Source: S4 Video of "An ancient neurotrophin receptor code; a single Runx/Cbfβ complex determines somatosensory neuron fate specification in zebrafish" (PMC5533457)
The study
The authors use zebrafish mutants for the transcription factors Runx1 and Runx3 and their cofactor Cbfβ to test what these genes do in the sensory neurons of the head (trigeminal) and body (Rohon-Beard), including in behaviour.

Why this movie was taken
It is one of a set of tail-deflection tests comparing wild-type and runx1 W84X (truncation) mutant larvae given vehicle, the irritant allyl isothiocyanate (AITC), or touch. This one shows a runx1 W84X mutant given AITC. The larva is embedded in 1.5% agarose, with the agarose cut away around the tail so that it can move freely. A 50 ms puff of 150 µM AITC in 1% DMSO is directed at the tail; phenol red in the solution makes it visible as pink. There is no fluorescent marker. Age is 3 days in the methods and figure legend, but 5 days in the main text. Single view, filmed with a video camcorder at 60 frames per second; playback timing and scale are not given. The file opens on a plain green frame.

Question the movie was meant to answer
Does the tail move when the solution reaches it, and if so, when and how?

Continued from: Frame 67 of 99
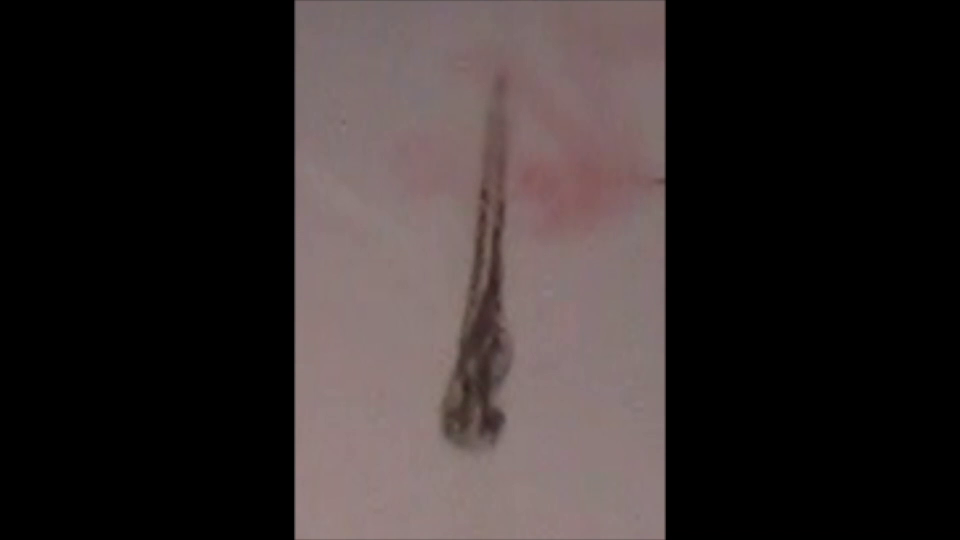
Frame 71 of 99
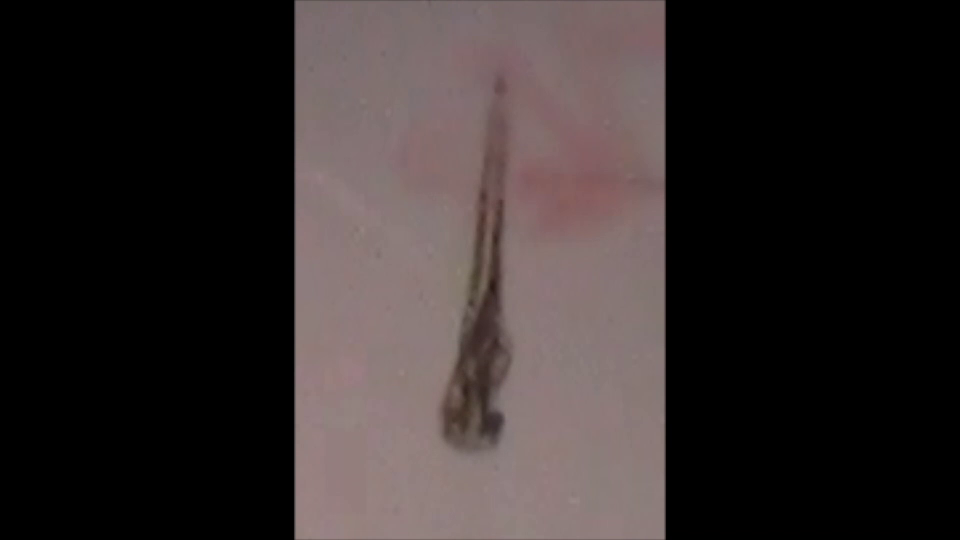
The mutant's escape circuit still drives no visible movement: from frame 67 to frame 71 the tail, trunk and head keep the same line, with no bend, twitch or beat. The eyes and trunk look slightly different from frame 69, but this is probably a compression change, because no curve develops along the body.

Phenol red remains beside the near flank and at the tip, with the paler patch on the far side, so AITC is probably still around the Rohon-Beard endings. If timing is continuous, about 720 ms have passed since the lean at frame 28. These four frames lengthen the silence by less than 70 ms, so they add little. Lost irritant detection and a low dose at the skin remain the main explanations. A general block in circuit or muscle is less likely, because a runx1 W84X larva touched on the tail in a companion movie bends it sharply to both sides; that is a different animal, so a fault in this one is not excluded.

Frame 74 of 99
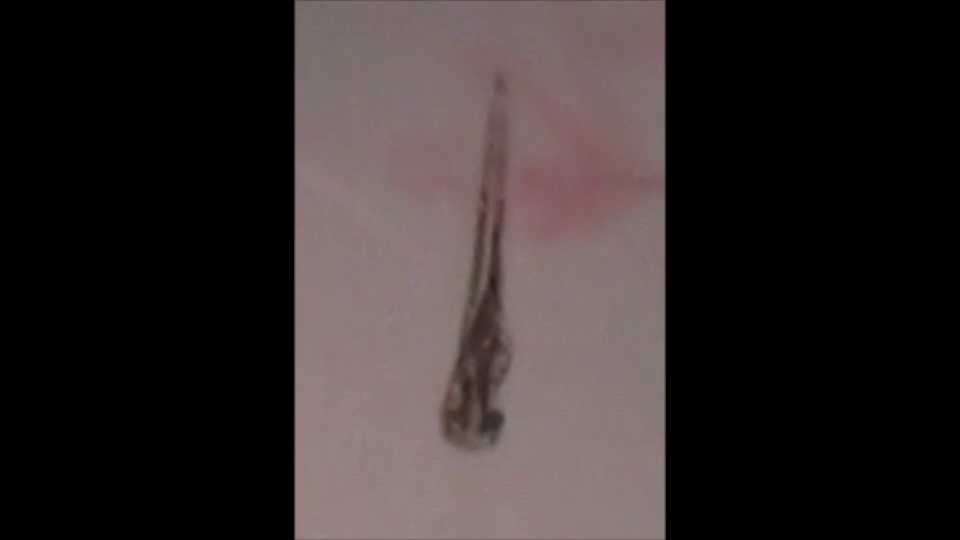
The mutant's escape circuit remains without visible output: from frame 71 to frame 74 the tail keeps its nearly straight line, and the trunk and head stay in place. The slight change in texture around the head and trunk is probably re-compression, because no bend accompanies it.

The phenol red keeps much the same pattern beside both flanks and around the tip. A strong tail beat would probably have stirred that dye, so its persistence argues against a vigorous escape having slipped between frames, though a weak twitch would leave little trace. Rohon-Beard endings are probably still exposed to AITC. If timing is continuous, about 770 ms have passed since the lean at frame 28, but these few frames barely strengthen the case for a missing irritant response and do not show where the pathway fails.

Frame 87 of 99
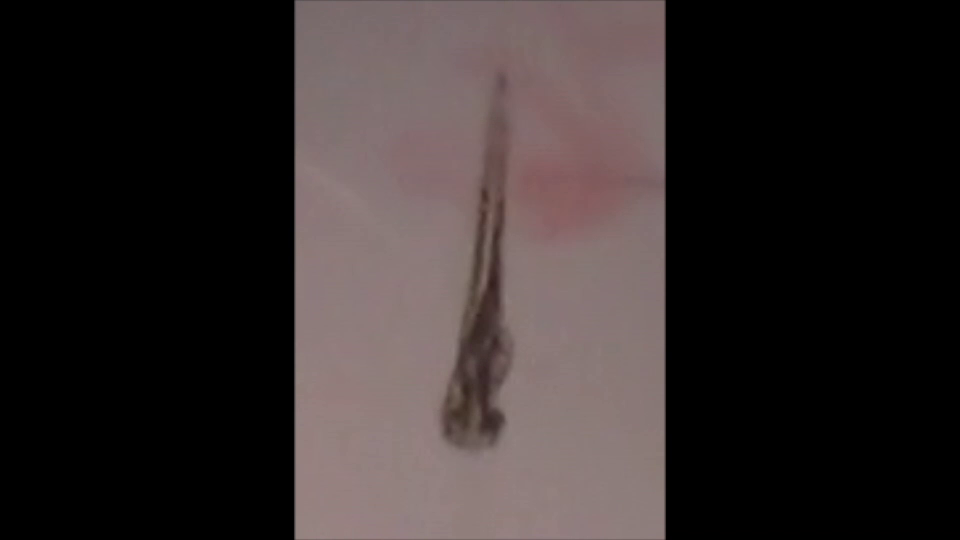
The mutant's escape circuit stays silent as exposure nears one second: from frame 74 to frame 87 the tail keeps its nearly straight line, with no bend, twitch or beat, and the trunk and head stay put. Blockiness around the head near frame 85 is a compression change, since no body curve accompanies it.

Phenol red remains beside the near flank, with the far-side patch pale and diffuse, so Rohon-Beard endings probably still have some AITC around them. If timing is continuous, about 980 ms have passed since the lean at frame 28. Any Trpa1b-driven input has had this long to sum in spinal interneurons, yet has not produced visible movement. If Runx1 loss is responsible, fewer neurons may express Trpa1b, or each may carry too little channel to excite the circuit. In mouse sensory ganglia, losing Runx1 strongly lowers TRPA1 messenger RNA (PMC2919460), which makes this plausible but does not show it for fish. The still tail cannot separate either from a low dose, or from a fault in the pathway that touch does not share.

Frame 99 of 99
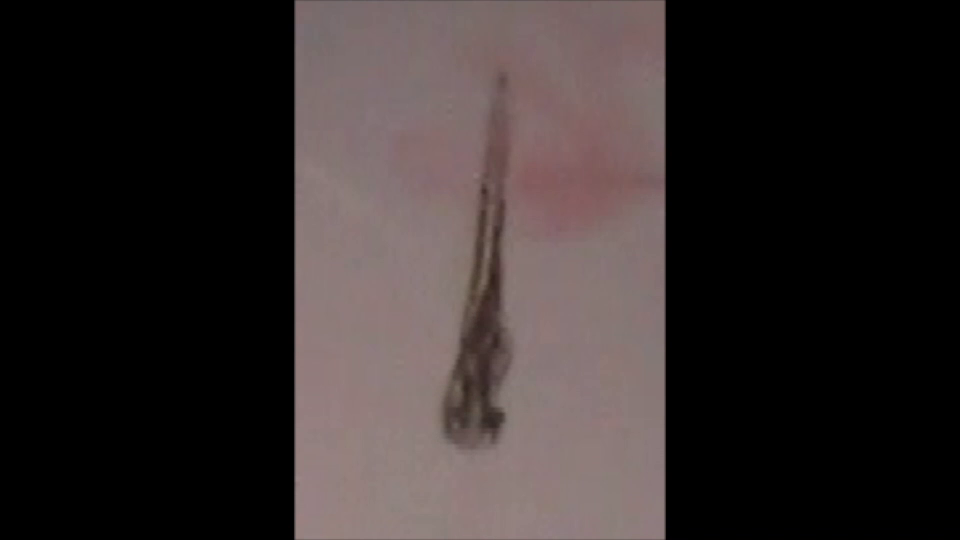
The mutant's escape circuit ends the recording without visible output: from frame 87 to frame 99 the tail keeps its nearly straight line, and the trunk and head stay put. The blockier head at frame 99 is re-compression, since no body curve accompanies it. Phenol red remains beside the near flank, with the faint far-side patch, so Rohon-Beard endings probably still have some AITC around them.

If timing is continuous, the record covers about 1.2 s after the lean at frame 28. Within it, the only clear movement was that shallow lean and slow return, best explained by the jet pushing a compliant tail. This larva therefore shows no clear active response to AITC, although a later one cannot be excluded. The companion movies narrow the cause: a wild-type larva given AITC bends violently about 130 to 150 ms after its lean begins, and a touched runx1 mutant bends to both sides, so the fault more likely lies in irritant sensing than in a general motor failure. Loss of Runx1-dependent irritant detection, perhaps through too little Trpa1b, would fit. Single larvae with unmatched puffs cannot prove it.

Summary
Rohon-Beard endings in the tail skin detect touch and irritants and excite spinal and hindbrain circuits, whose motor neurons bend the tail. In other zebrafish work, AITC acts on these neurons through Trpa1b.

After a blank opening frame, the runx1 mutant rests with a nearly straight tail through frame 26, while phenol red, probably leaked before the puff, stops just short of the skin. The tail shifts at frame 27 and by frame 28 leans away from the pipette by about an eighth of body length, as dye reaches its far side and tip. It recoils about four fifths of the way by frame 35, creeps nearly all the rest by frame 51, and then only a trace more. The lean and slow return, without alternating beats, are best explained by the jet pushing a compliant tail. No bend follows through frame 99 with dye alongside, so motor output is silent. At the assumed 60 frames per second, the record ends about 1.2 s after the lean; the blank at frames 36 and 37 makes timing less certain.

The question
The tail moves when the solution arrives, but probably passively: it leans at frames 27–28, is mostly back by frame 35 and nearly at rest by frame 51. No clear active escape appears before or after.

The companion movies make this informative. A wild-type larva given AITC also leans with the jet and eases partway back, then bends its tail almost double to both sides, starting about 130 to 150 ms after the lean begins and lasting nearly 200 ms. The mutant shows nothing like this over 1.2 s. Neither genotype visibly escapes in the vehicle movies, though those puffs push the tail little. A runx1 mutant touched on the tail bends it sharply, so the circuit and muscle can work without Runx1. Together these fit lost irritant detection. They remain single larvae: the wild type had more dye and a stronger push, and a weak contraction within the lean, a brief flick in the gap or a later response cannot be excluded.

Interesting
1. The jet bends the tail without a prompt touch escape, in the wild type as well as in this mutant. A smooth flow may be a poorer touch stimulus than a probe, so weakened mutant mechanosensation is not needed to explain it. Confidence is high for the bend, moderate for the cause. Graded vehicle puffs that bend the tail equally in both genotypes, with calcium imaging of Rohon-Beard neurons, would test this.

2. Dye sits beside the tail before the puff. Leaked AITC could desensitize Trpa1b, but the wild-type tail lies in a larger cloud beforehand and still responds, so this alone is an unlikely reason for the mutant's silence. Confidence is moderate for leakage, low for desensitization. Retracting the pipette until delivery, with matched doses, would test it.

3. The distal tail drifts toward the pipette side long after the jet, mostly until about frame 51. It ends at its resting line without overshoot, which fits slow elastic recoil or residual flow better than contraction on that side. Confidence is moderate for a passive cause. Repeating the puff with paralysed larvae, or recording from motor nerves, would separate them.

